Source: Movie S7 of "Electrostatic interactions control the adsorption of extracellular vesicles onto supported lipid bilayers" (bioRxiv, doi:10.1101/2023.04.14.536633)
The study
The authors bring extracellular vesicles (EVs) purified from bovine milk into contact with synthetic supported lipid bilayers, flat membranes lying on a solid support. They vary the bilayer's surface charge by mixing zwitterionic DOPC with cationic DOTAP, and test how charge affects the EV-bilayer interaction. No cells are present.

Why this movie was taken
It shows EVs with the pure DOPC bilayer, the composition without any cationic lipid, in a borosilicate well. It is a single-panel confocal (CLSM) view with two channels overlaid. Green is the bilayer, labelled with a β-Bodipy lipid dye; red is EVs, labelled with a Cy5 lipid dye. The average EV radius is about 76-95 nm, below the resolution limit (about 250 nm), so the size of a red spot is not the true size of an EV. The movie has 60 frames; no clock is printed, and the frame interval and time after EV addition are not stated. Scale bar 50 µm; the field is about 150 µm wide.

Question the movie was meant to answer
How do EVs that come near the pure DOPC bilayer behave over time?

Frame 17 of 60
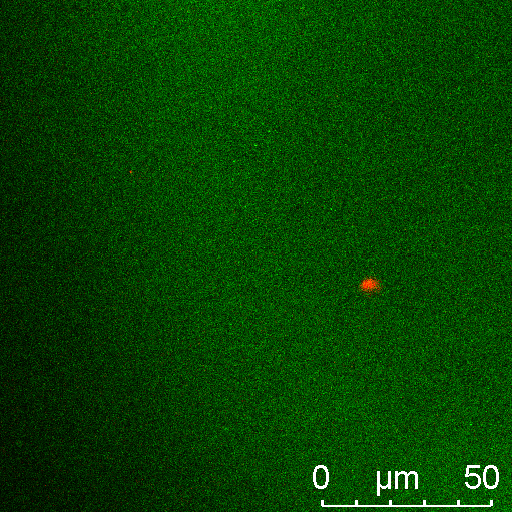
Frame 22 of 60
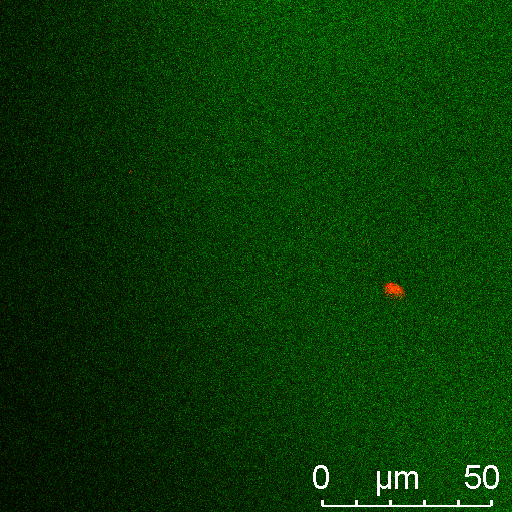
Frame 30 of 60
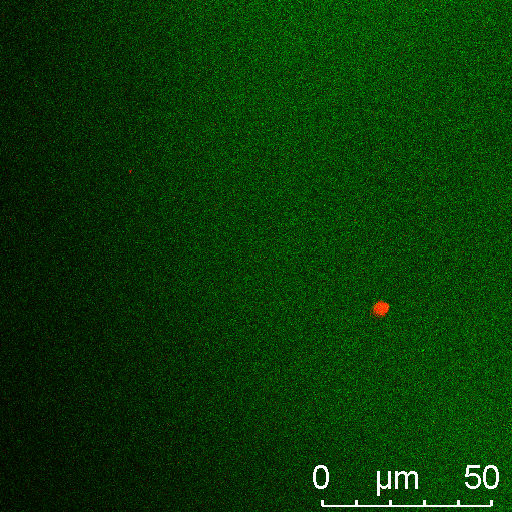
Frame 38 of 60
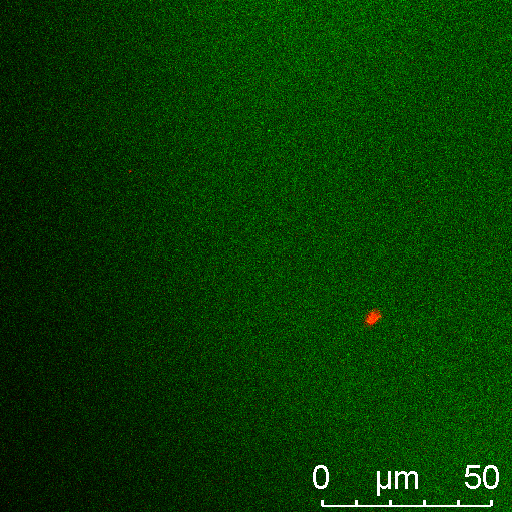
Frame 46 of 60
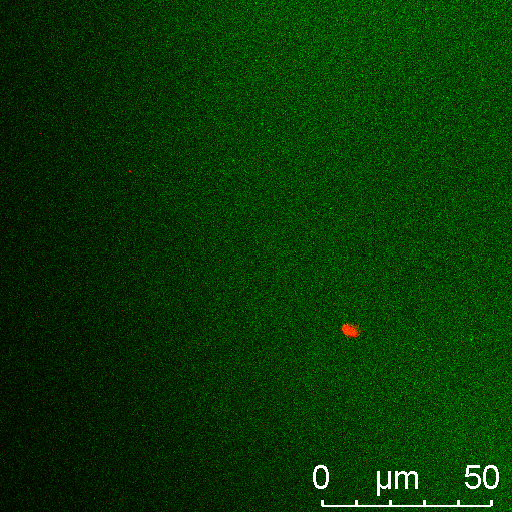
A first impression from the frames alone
EV cluster may alternate between slow, in-focus contact and faster, lifted hops. Seen: the body's two near-stops (frames 24-26 and 57-60) occur while it is compact and bright. Several larger displacements accompany blur: entry at 12-15, the shift around 18-21, the jump at 26-27, the shift around 39-41, and the wandering at 53-56. Known: a particle near a wall diffuses more slowly, and weakly adhering particles can move by intermittent desorption and hopping. Inference: the body may repeatedly touch or nearly touch the DOPC bilayer, slow down, lift off and land elsewhere. That would be weak reversible attraction rather than no interaction, and pooling all steps into one mean squared displacement would hide it. Caution: blurred discs are harder to locate, which inflates apparent steps, and some compact frames (for example 29-33) still show movement.

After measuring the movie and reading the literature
Drifting vesicle clump shows no clear stop-and-hop
In the one movie available, a single clump labelled as milk vesicles wanders and bobs in and out of focus near an uncharged membrane; its steps are only weakly linked to its focus, a single random walk describes the track adequately, and it keeps turning during its longest pause, so touching, sticking and hopping are not shown.

One body in one movie was available, with no clock, no height axis and no bead control, so the tests that would decide contact could not be run. What follows concerns that body's 45 measurable steps.

The first reader proposed that it alternates between slow, sharp contact with the DOPC membrane and fast, blurred hops, a sign of weak reversible attraction.

The raw description is partly right. The body fades and sharpens repeatedly, and a stationary red speck does not fade with it, so the body itself is probably changing height or tilt. The last frames hold a real pause: 0.46 and 0.22 µm, then 1.07 µm, against a median of 1.5 µm. The 5.1 µm jump at 26-27 is real. Localisation error is only 0.4% of the mean squared step. Seven of the ten fastest steps join two blurred frames.

A coupled alternation is not established. Step size rises weakly with blur (rho 0.25, p=0.10; 0.18, p=0.28 after the entry). The mean squared step is 2.3 times larger when blurred, with two-sided permutation p=0.08, falling to 1.8 times and p=0.31 after the entry; a continuous model gives p=0.25. One mobility state is preferred by BIC; the two-state gain has p=0.067, and a pause like 57-59 arises in 6.6% of one-state walks. These are borderline. Of the ten slowest steps only three are compact at both ends; 38-39, 0.42 µm, goes into blur. In the final pause the elongated body turns in two of three intervals, so it is not rigidly stuck, though one pivoting contact could remain.

Sharp focus also need not mean contact. The brightest green band slides across the field, and green around the body falls from 72 to 51, lowest around the pause, fitting axial drift, tilt or bleaching. The bilayer's optical thickness in side view cannot resolve touching from a small gap.

If a twofold coupling is real, hydrodynamics alone predicts it: Faxén's law, matched to measured heights in PMC11894793, gives about two between near-contact and two radii. Hopping with true affinity is known for proteins on bilayers (PMC4671060).

The paper says EVs approaching DOPC did not adsorb and moved away, models DOPC as repulsive, and shows a small, nonzero DOPC QCM-D shift. It presents no track analysis.

Power was 87% for a fivefold difference but 28% for twofold. Weak contact is unproved, not disproved; passive near-wall motion is the best reading.

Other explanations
1. Weak reversible attraction with hop-and-land (first reader), ~8%. For: 57-59 pause; two-state p=0.067; 7 of 10 fastest steps blurred; 15-60 bootstrap interval excludes 1. Against: BIC; two-sided permutation p=0.082, and 0.31 for 21-60; continuous model p=0.245; 6 of 20 blurred steps are slow; rotation in the pause; no persistence. The paper's DOPC curve is repulsive without a minimum, but it is for one 94.5 nm EV with van der Waals only in a short-range empirical term, so does not settle a large aggregate.
2. No height-mobility coupling at all: chance and selected events, ~35% as a sub-case of the best explanation. For: the p values above. Against: nearly all focus measures point the same way.
3. Localisation error inflating blurred steps, <2%: 0.4% of mean squared step. The two trackers differ by mean 0.7, max 2.1 px, so lopsided blur may alter small steps but not the large ones.
4. Lateral stage motion or focus jitter making the hops, <5%: static specks stay within about 1-3 px and do not covary with body focus. Slow axial drift, tilt or bleaching is likely: the green maximum moves left to right and green around the body falls 72 to 51, lowest around the final pause, so 'in focus' is a poor sign of 'on the bilayer'.
5. Convection as a contributor, ~10%: net wander exists, but step directions do not persist.

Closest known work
Nearest: PMC11894793 (opened at passages). Same: lateral diffusion falls near a wall following Faxen, with no adhesion. Differs: catalytic Janus colloids, calibrated height, bare substrate.
PMC4671060 (opened at passages). Same: unbind, bulk excursion, rebind on supported bilayers, with jumps hidden in time-averaged MSD, the very pattern proposed. Differs: single C2-domain proteins with real membrane affinity, many tracks.
PMC7351846 (opened at passages): theory of vesicle deformation in ligand-receptor attachment to a supported bilayer; no lateral motion in the passages found.
PMC5036154 (abstract only): nanoparticles deliberately attached to a bilayer and tracked under flow.
Left as new: only the possibility of such contacts by an EV aggregate on pure DOPC, which this movie does not establish.

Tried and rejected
Localisation error as cause of large steps: rejected (0.4% of mean squared step). Stage jitter as cause of blur: disfavoured by static specks. Two-state model: not preferred by BIC, borderline by simulation. Cut-offs 6.1-7.3 px: no robust separation. Second tracker: same answer. Permutation of the MSD ratio, continuous focus-dependent mobility and leaving out the largest steps: no robust coupling. Rotation during the pause: body turns. A check's whole-frame peak finder was caught by the scale-bar text in dim frames and discarded. Six literature searches gave no EV hop-and-land report on zwitterionic bilayers; a limited search.

